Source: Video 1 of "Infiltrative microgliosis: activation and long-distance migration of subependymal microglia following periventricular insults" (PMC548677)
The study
The authors inject a high dose of rhodamine dye into the left lateral ventricle of adult male C57BL/6 mice. The ependymal cells lining the ventricle take up the dye and are damaged by it. The authors then study the microglia lying just beneath this lining, in fixed tissue and in live brain slices.

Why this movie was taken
It looks at live tissue from a mouse injected 24 h before sacrifice, with no second lesion described. Red is rhodamine fluorescence, which may be in ependymal cells, their debris or subventricular microglia. Examples of ependymal debris are pseudocolored yellow. White arrows appear in the first frame; the caption does not say what they mark (in the related figure a white arrow marks a microglial cell). Single panel, 40× original magnification; each frame is a confocal projection of 6 images 8 µm apart. The frame interval is not given for this movie (1.5 to 4 min across the study); there is no printed clock or scale bar.

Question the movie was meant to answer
How do dye-labeled microglia behave near ependymal debris, and do they interact with it?

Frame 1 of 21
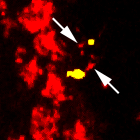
The ventricle wall of this mouse is lined by ependyma, normally a continuous ciliated epithelium between cerebrospinal fluid and brain, with microglia lying just beneath it. In healthy brain, microglia survey their surroundings with mobile processes; when neighbours die, they can extend toward the remains and engulf them. Here the ependymal cells took up a damaging dose of rhodamine 24 h earlier, and the movie asks whether nearby microglia carrying the dye handle what is left of them.

The lining already looks injured: the heavily loaded cells, probably mostly ependyma, form a ragged band of clumps separated by gaps, some mottled, rather than an even sheet. Beyond it, probably on the subventricular side, lie small labelled bodies, some with cores as bright as the clumps and others faint; two are arrowed and likely microglia or parts of them. They could have gained dye by engulfing ependymal fragments or by direct uptake, and because rhodamine marks the dye rather than a cell type, identity will have to come from behaviour. Two marked pieces of ependymal debris sit among these bodies. The larger nearly touches one arrowed body; the smaller has the other arrowed body on one side and, about its own width away on the other, a faint strand that may be a thin process. In a projection through several focal planes, closeness does not establish contact, and a single frame cannot yet show motility or phagocytosis.

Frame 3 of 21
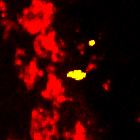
The small bodies beneath the lining stay where they were and change only slightly in form, so nothing yet amounts to migration or clearance. The body beside the larger piece of debris keeps a tapered end pointing at it, while weak label on its far side spreads into a faint streak. The other arrowed body becomes dimmer and broader. If these are microglia, they may be rearranging processes or dye-filled compartments around a stationary soma, but a slight shift in focus could produce changes this small.

Both pieces of debris move only with the slight drift of the whole slice, so nothing is visibly pulling on them or engulfing them. The heavily loaded ependymal clumps also largely hold their shapes, as expected of injured, non-migratory cells. The lasting closeness of the tapered body to the debris fits a resting contact, though the projection still cannot separate touching from overlap in depth.

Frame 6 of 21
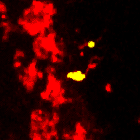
The small bodies beneath the lining now change shape in ways that slice drift cannot explain, as living microglia reshaping their processes would. The one beside the larger debris draws its bright part away, against the drift, while its tapered end thins into a stalk still reaching the debris. Faint label on its far side forms a curved, process-like arc. This makes the stationary soma suggested earlier less certain: the cell may be pulling back while its process stays attached, or dye-filled compartments may be moving within it.

Near the smaller debris, a dim body late in the interval becomes a streak that closes the gap to it, perhaps a process probing the fragment. On the fragment's opposite side the faint strand, upright at first, leans toward it, so a second process may be approaching. Farther from the ventricle, another body merges with its side lobe and becomes compact; its main part shifts toward the lobe as they join, so the cell may be moving into a protrusion as much as retracting one.

Neither debris piece is pulled toward these bodies or visibly broken down, so this looks like contact or probing rather than engulfment. The ependymal clumps mostly just drift, which fits passive, damaged cells.

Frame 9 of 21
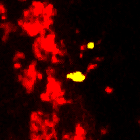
The bodies beneath the lining keep remodelling in place, as microglia probing their surroundings would, and still show no clear net travel. Beside the larger debris, the bright part stops moving away and lengthens back along its stalk, which thickens before thinning again at the tip. On its far side, the arc breaks from the bright part and leaves a separate patch. Label thus seems to shift along a process, so the earlier "pulling back" now looks more like a reversible rearrangement than a cell leaving.

At the smaller debris, the body gathers into a brighter, compact form closer to the fragment rather than drawing back. The label joining them stays continuous for most of the interval and has weakened by its end. Label may be flowing into the probing process, although a change of depth could look similar. From the opposite side the faint strand has come closer and leans toward the same fragment. The isolated body deeper in the tissue reshapes too, becoming lobed and then elongating along a new axis, so motility is not confined to debris.

Both fragments stay in place and essentially intact, so engulfment remains unsupported.

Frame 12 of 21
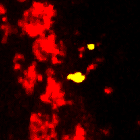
The microglia-like bodies keep making small adjustments around the debris without engulfing it, more like maintained probing than clearance. Beside the larger fragment, the cell's bright part stays in place. Label briefly bridges to its separate far-side patch and then parts again, which favours the two belonging to one cell or process. The stalk toward the debris shortens, then reaches almost back to it. This is one brief cycle that could reflect dye moving within the process or a small focus change, so it weakens the earlier idea of a steadily attached process.

At the smaller fragment, the neighbouring body now lets go: a gap opens and the body spreads into a wedge, ending slightly farther from the debris. As it withdraws, the faint strand on the opposite side keeps closing in and its brightened tip comes almost up to the fragment. The two sides of one fragment are thus behaving oppositely. The body deeper in the tissue flattens and rounds up again without travelling.

Neither fragment is displaced beyond the slight tissue drift or visibly consumed. Microglia may be sampling debris they are not engulfing, but unlabelled parts of their processes would be invisible here.

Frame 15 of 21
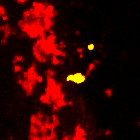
The microglia-like cell beside the larger debris re-extends toward it, so its contact looks repeated rather than lost. Its stalk reaches back to the fragment early in the interval and is thicker and longer by the end. Meanwhile the far-side patch rejoins the bright part and draws in toward it, making one hooked, continuous structure. This strengthens the view that they belong to one cell or process. The cell could be redistributing cytoplasm or dye-filled vesicles toward the debris, perhaps by actin-driven remodelling, although a tilt in depth could also lengthen the stalk.

The body near the smaller fragment stays joined to the small spot on its far end, giving a two-lobed form, and its upper lobe edges farther from the debris. On the opposite side the faint strand swings almost level with the fragment and points straight at it. The neighbours of the two fragments therefore behave independently. The deeper body bends from a compact form into a lobed one without clear migration.

The larger fragment stays in place and is not enclosed. The smaller only flickers in outline within the range it showed from the start, and its flat pseudocolour hides how much dye it holds, so digestion cannot be read from it. The ependymal clumps show only minor changes in outline, still consistent with passive, damaged cells.

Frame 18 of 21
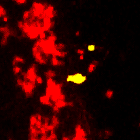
The microglia-like cell beside the larger debris withdraws its labelled stalk again, completing another reach-and-retract cycle without taking the fragment with it. The stalk thins while a faint tip still points at the debris, then disappears, leaving a clear gap. The hook on the far side shortens too, so dye gathers into one compact body that has moved over these frames no more than the tissue drift. Retraction at both ends argues against a cell crawling away and fits reversible process remodelling or dye-filled vesicles moving inward, though a shift in depth or an unlabelled tip still touching the debris cannot be excluded.

The neighbour near the smaller fragment stays two-lobed and does not re-approach it. The faint strand on the opposite side now lies end-on to that fragment and reaches or nearly reaches it. It has crossed more distance than the tissue drift would carry it, so a thin process has probably arrived there. The deeper body rounds up from its lobed form after edging about a third of its width deeper since frame 12.

Both fragments persist, which supports intermittent or sustained probing over engulfment.

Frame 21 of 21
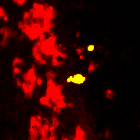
The microglia-like cells end the movie still remodelling, without a renewed labelled reach to the larger debris. Beside that fragment, the cell broadens and its far-side arm shortens and spreads sideways; a short taper points at the debris across a persistent gap. At the smaller fragment, the two-lobed neighbour keeps about the same brightness, its upper lobe shifting slightly away with only faint label on the debris side. The faint strand opposite stays pointed at the fragment, its end at or close to the fragment's edge, so this approach is held rather than brief.

The deeper body changes most, opening from a compact spot into separate lobes and then a ring-like outline around a weakly labelled centre. Dye-filled compartments may be spreading around a vacuole or nucleus, or the cell may be curling a process; a ring alone does not show a phagosome.

The larger fragment's narrow end looks more notched, but its pseudocoloured edge makes this weak evidence of breakdown. Both fragments remain unengulfed, so the movie supports local motility and probable probing, with uptake undemonstrated and cell identity resting on behaviour.

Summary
Ependymal cells normally form a continuous ciliated lining over the subventricular tissue, where microglia survey and can clear dead cells. Here, 24 h after rhodamine loading, the lining is a ragged band of heavily labelled clumps that mostly hold their shape, as damaged, passive cells would. Beneath it, small labelled bodies, probably microglial, remodel while shifting little: relative to the debris, none of those followed moves more than about half its own size. The body beside the larger debris tapers toward it in frames 1–3, thins to a stalk reaching it by frame 6, shortens and re-extends around frames 9–12, reaches it again by frame 15 and withdraws by frame 18, leaving a gap through frame 21. The neighbour of the smaller fragment bridges to it from about frame 6 to frame 8, stays close through frame 9, then withdraws and edges away. From the opposite side, a faint strand leans in on the same fragment from the first frames, comes close by about frame 11, lies end-on to it by about frame 16 and stays there. A deeper body changes shape throughout and becomes ring-like by frame 21. Both fragments persist. The frame interval is not given; at the study's 1.5–4 min, the movie would span roughly 30–80 min.

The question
The movie answers this partly. Dye-labelled bodies that are probably microglia stay near ependymal debris and extend and withdraw labelled processes. Frames 6 and 15 show the closest approaches to the larger fragment, frames 18–21 the withdrawal, frames 6–8 the bridge to the smaller one, and frames 16–21 the strand held at its other side. This supports probing, brief in some places and sustained in another. The movie shows no engulfment, dragging or convincing digestion of either fragment, and flat pseudocolour hides any loss of dye inside them. For comparison, microglia in the zebrafish spinal cord engulfed a freshly killed neuron in about 27 min (PMC4553390), so uptake at that pace could have fitted within this movie. True contact remains unproven because the projection merges focal planes, and unlabelled process tips would be invisible. Rhodamine does not identify the cells, and without an undamaged comparison the movie cannot show that debris provokes this motility.

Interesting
1. The cell beside the larger debris remodels at both ends: its far-side arm rejoins the bright part as the stalk lengthens (frames 12–15), then both shorten (frame 18). Cytoplasm or dye-filled vesicles may be shuttling within one cell. Confidence is moderate that label redistributes, low on mechanism. Test with CX3CR1-GFP microglia, faster full-depth imaging and actin inhibition.

2. The movie mixes two kinds of motion. The deeper body reshapes far from marked debris and the debris neighbours are out of step, as in ongoing surveillance, yet the faint strand moves steadily onto the smaller fragment, as a directed response might. Confidence is moderate that both motions are real, low that debris guides the strand, which could be a thin process crossing by chance. In hippocampal slices, blocking P2Y12 stops process attraction to ATP but spares surveillance (PMC5783715), so P2Y12 block, with process direction measured near and far from debris and in slices with undamaged ependyma, would separate them.

3. The deeper body becomes ring-like in frame 21. Dye may surround a vacuole, phagosome or nucleus, or a process may have curled. Confidence is low, since only the end of the movie shows it. Test with nuclear and lysosomal dyes, CD68 staining or electron microscopy of the same cell.

